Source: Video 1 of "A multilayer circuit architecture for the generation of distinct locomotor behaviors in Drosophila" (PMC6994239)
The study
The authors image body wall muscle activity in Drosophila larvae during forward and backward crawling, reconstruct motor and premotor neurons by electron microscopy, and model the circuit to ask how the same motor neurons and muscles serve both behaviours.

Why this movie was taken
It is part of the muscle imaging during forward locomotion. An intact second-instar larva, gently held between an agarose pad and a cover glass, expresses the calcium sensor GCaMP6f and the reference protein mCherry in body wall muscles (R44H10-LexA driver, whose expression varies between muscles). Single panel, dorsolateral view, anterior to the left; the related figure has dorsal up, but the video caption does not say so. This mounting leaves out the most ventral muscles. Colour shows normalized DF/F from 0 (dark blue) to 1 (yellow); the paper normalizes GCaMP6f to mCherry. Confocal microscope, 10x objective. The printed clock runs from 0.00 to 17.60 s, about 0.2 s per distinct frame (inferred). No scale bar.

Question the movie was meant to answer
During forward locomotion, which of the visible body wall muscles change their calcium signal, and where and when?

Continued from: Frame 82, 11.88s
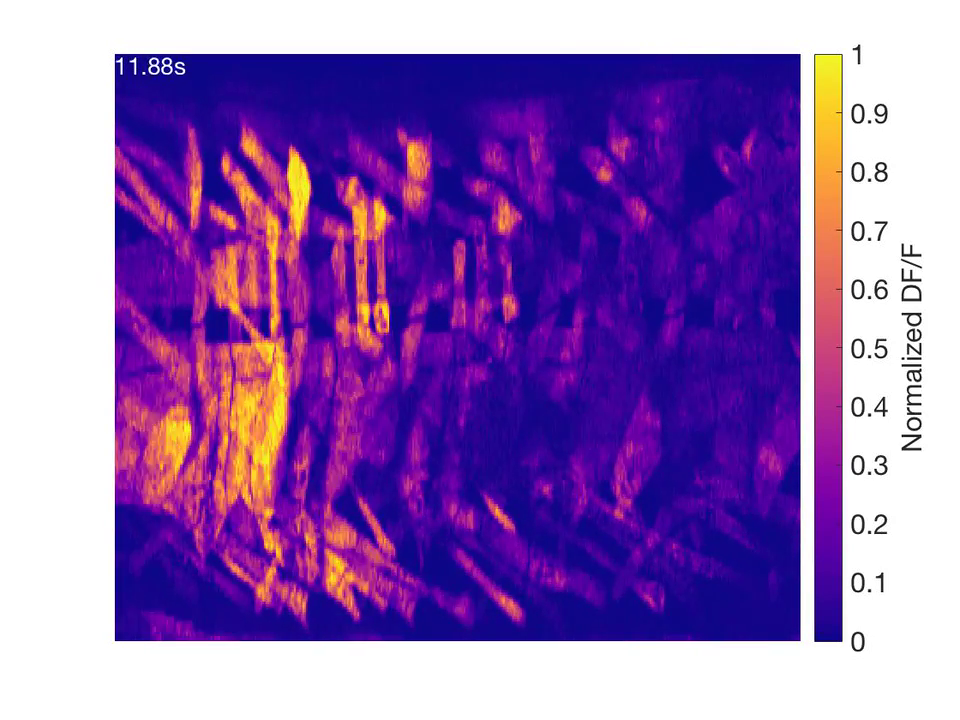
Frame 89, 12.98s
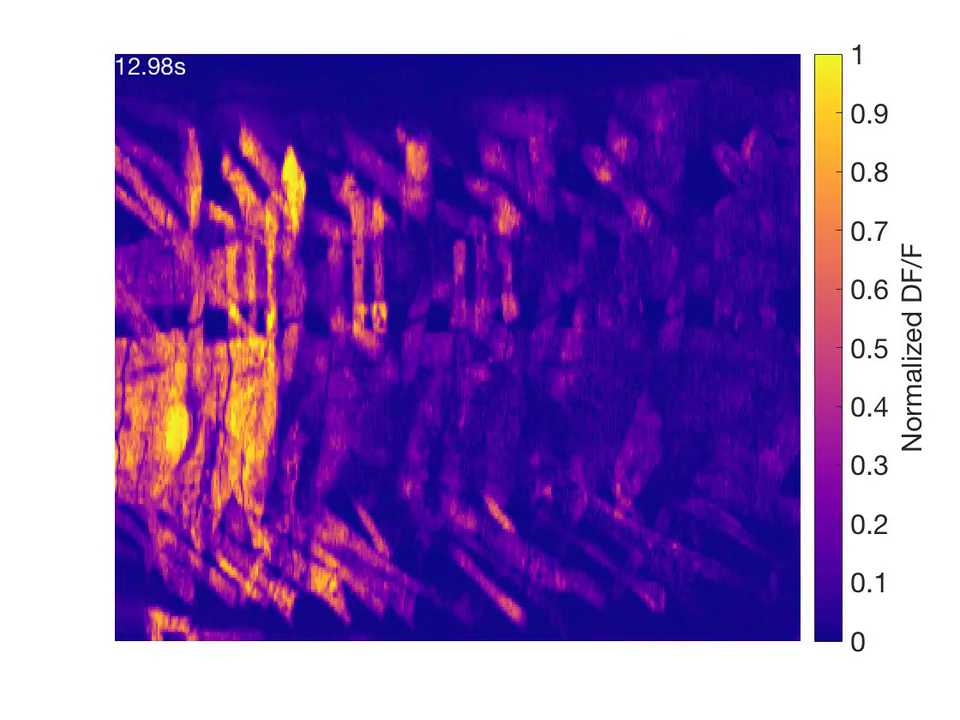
The wave drive now engages nearly the whole flank of the most anterior visible segment, so two adjacent flanks are strongly active together. Its fibres rise from about 0.3-0.6 to 0.7-0.85, including the dorsal part nearest the transverse territory, which had stayed near rest and climbs mostly between 11.7 and 12.5 s. The ventral part of this flank was active far earlier, so it again leads the dorsal part. Its lateral band stays near 0.2 with no distinct fibres, so late transverse recruitment has not begun here.

In the peak segment, the fainter transverse fibres catch up to about 0.75-0.8 while the flank remains high, though its rear margin starts to slip from maximum. Its flank drive may be about to wane.

The segment behind continues relaxing: its flank falls to about 0.2 and its transverse fibres to about 0.6-0.65, still the last to let go. Farther back, the leaf-shaped flank fibre that had brightened a second time fades toward 0.2, so that rise was transient. A small area at the front ventral edge also brightens, but its muscle identity is unclear, and it may partly have moved into view.

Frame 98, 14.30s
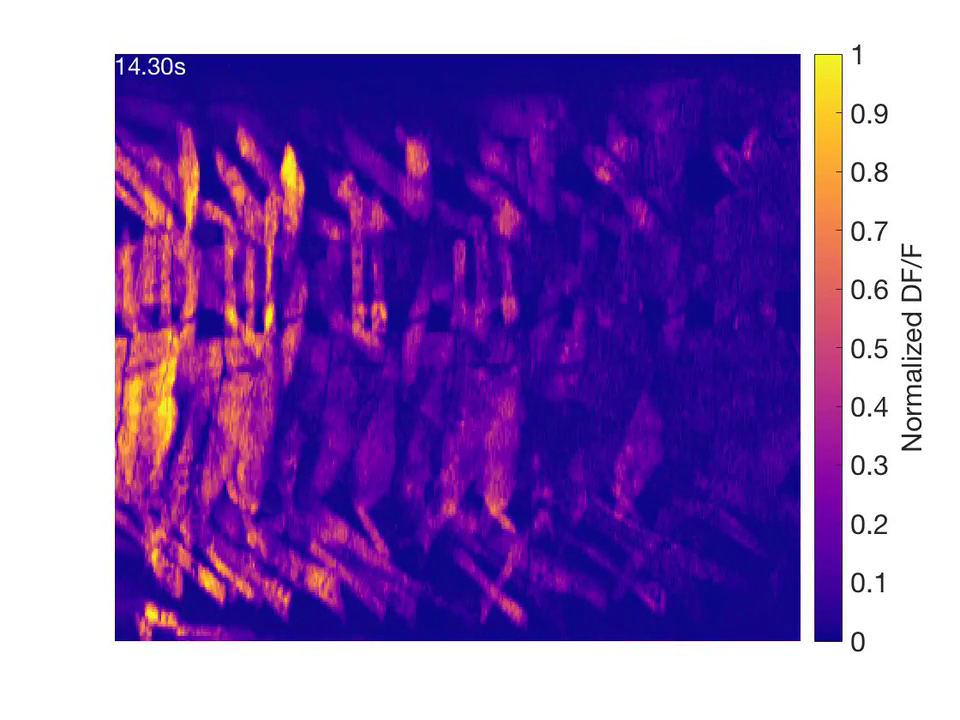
Late transverse recruitment now reaches the most anterior visible segment. Its transverse territory rises from about 0.2 to 0.5-0.6, mostly after about 13.6 s, with distinct parallel fibres appearing. The flank is still strengthening, reaching 0.9-1 along its rear margin as it narrows, so the two groups again overlap. The step from the previous segment is about 3 s, longer than the 2 s of the two steps before but like the one that led into the mid-body, so the wave's progress is irregular rather than simply slowing.

One segment back, the flank falls from about 0.8 to 0.5-0.6. Its transverse fibres decline less, the rearmost staying brightest, so the handover repeats there.

Three segments behind the front, a relaxed rear flank fibre rises again, from below 0.1 to about 0.4 starting at 13 s, while its transverse fibres keep fading; the flank just ahead begins to follow faintly. This is the same second rise already seen in the two rearmost segments, now stronger and farther forward, and about 6-7 s after this segment's transverse fibres joined. It is probably a late, flank-only phase of motor drive travelling behind the wave.

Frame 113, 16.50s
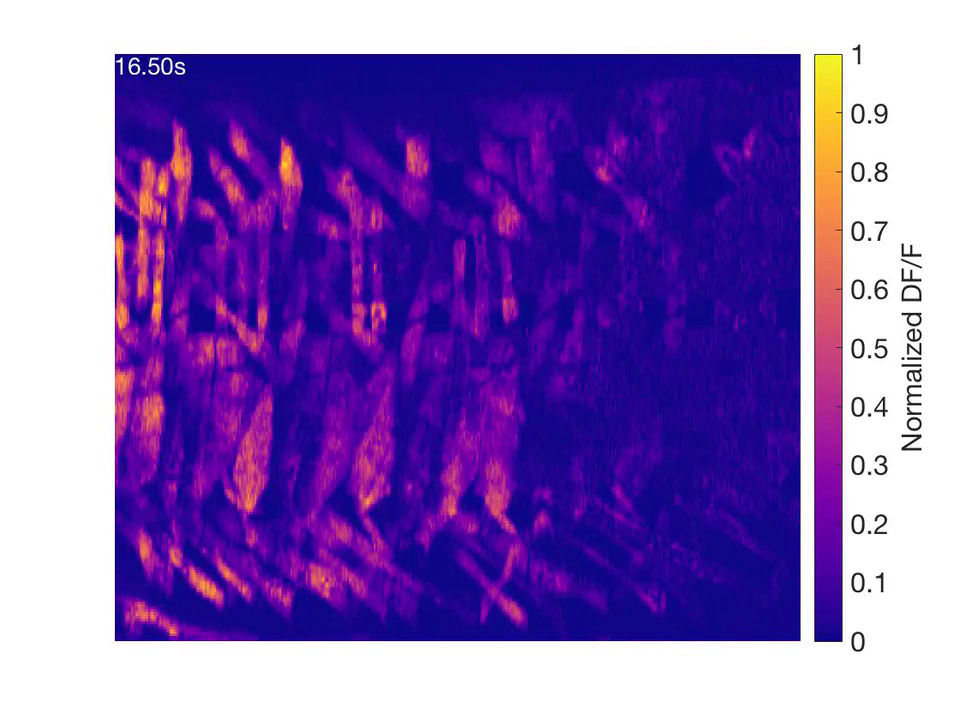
The wave is leaving the visible segments, and the flank-to-transverse handover now reaches the most anterior one. Its transverse fibres climb to about 0.8-0.9 by 15 s and stay near 0.7-0.85, while the flank holds near maximum until about 15 s and then falls to roughly 0.4-0.7. Flank motor drive has probably ended first again. One segment back, the transverse fibres sink to about 0.4-0.5 as most of the flank relaxes.

The second flank rise keeps advancing toward the head behind the wave. In the next segment forward a leaf-shaped rear flank fibre climbs from about 0.1-0.2 to 0.4-0.5 between 14 and 15.5 s, and its counterpart another segment ahead follows from about 15.6 s, reaching 0.5-0.6. With the earlier rises at the rear, five successive segments have now done this in tail-to-head order, each about 4-7 s after its own transverse fibres joined. Dorsal and transverse muscles do not take part, and the rearmost segments, which had their turn long before, stay low. The fixed order favours a late phase tied to this wave, perhaps for posture or driven by sensory feedback, over an unrelated new wave.

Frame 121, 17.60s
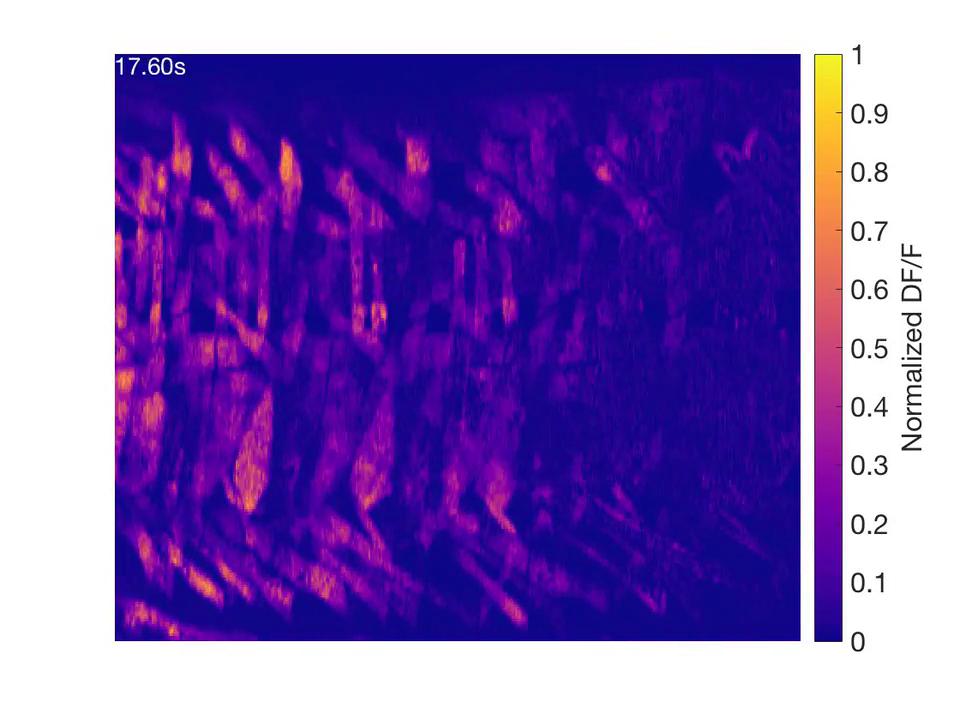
The visible body wall is winding down, and the transverse muscles of the most anterior segment now release as well. Their calcium slips from about 0.7-0.85 to 0.45-0.6, mostly before 17.2 s, so transverse motor drive has probably ended there too. Patches of that flank hold near 0.5-0.7, so here the flank does not finish relaxing before the transverse fibres begin to.

The second flank rise also fades from rear to front. In the mid-body segment the flank falls from about 0.4 to 0.3 at its brightest, the leaf-shaped fibre ahead drops slightly, and its counterpart one segment further forward holds near 0.5. Transverse fibres in these segments do not rise, which supports selective flank drive. Compact dorsal fibres and ventral obliques decline only slightly, perhaps from lingering drive or slower calcium clearance.

The tail, where this second rise appeared and faded much earlier, remains quiet, so no new forward wave begins before the recording ends.

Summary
Larval body wall muscles repeat from segment to segment, and their motor neurons drive both shortening and the calcium rise reported here. This movie shows one slow forward wave. At 0 s the posterior segments were active, and by 1.5 s activity was spreading toward the head. Each visible segment went through similar phases. The ventral part of the flank usually rose first; most dorsal obliques followed by roughly 1-2 s, though a short dorsal fibre could follow within a few tenths of a second, and the dorsal part of the flank rose with or after the obliques. Transverse fibres rose later still, at about 1.4, 3.3, 6.5, 8.4, 10.4 and 13.7 s in six successive segments. Flank and transverse fibres overlapped before the flank usually released first, most clearly at 8.4 s. Several segments were active at once, so neighbouring segments overlapped rather than relaying activity one by one. The wave began leaving the most anterior segment after 15 s. A weaker, flank-only second rise followed it from tail to head, from about 5.7 s in the rearmost visible segment to 15.6 s near the front. Staggered premotor excitation and inhibition probably set these delays, but no neurons were imaged.

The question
Mostly yes: flank fibres, dorsal obliques, dorsalmost fibres, transverse fibres, the diagonal fibre above the flank, a faint lateral band that is probably a longitudinal muscle, and the slender ventral obliques all change their calcium signal during the forward wave. The tail-to-head order is clear from 0.00, 5.06, 8.36 and 12.98 s. Ventral-flank-before-dorsal timing shows best at 2-6 s, late transverse recruitment at 7-10 s, and the handover at 5.06 and 8.36 s. The longitudinal-then-transverse order agrees with other work (PMC4980426). The answer is partial because this is one wave in one held animal, and muscles are not labelled individually. Uneven reporter expression may hide weak or early signals, and the most ventral muscles are missing. Calcium also only approximates motor neuron timing.

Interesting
1. Rear flank fibres, leaf-shaped where their outline is clear, brightened a second time in five successive segments, starting at about 5.7, 10.3, 13.0, 13.9 and 15.6 s, some 4-7 s after their transverse fibres. The dorsal part of the flank, dorsal and transverse muscles did not take part. The repeated order suggests a late phase of the same wave; a sensory or postural response to re-lengthening is an alternative. I am confident of the event, not its cause or the muscle's identity. Image many cycles, then silence sensory feedback.

2. A rear patch of the most anterior flank reached about 0.45 by 5.06 s while segments behind it stayed low. The anterior end may be driven separately, perhaps as anchoring or preparation; because the patch lies where the late second rise occurs in other segments, it could instead be the late phase of an earlier, unseen wave. Confidence in the cause is low. Compare fictive waves in isolated nerve cords, and image the head and thorax together with the tail.

3. Compact dorsal fibres still held signal at 12.98 and 17.60 s, after their flanks had relaxed. This could mean lingering motor drive, slower calcium clearance or a normalization effect. Confidence in the cause is low. Record from these muscles while imaging, and repeat with a uniformly expressed driver.

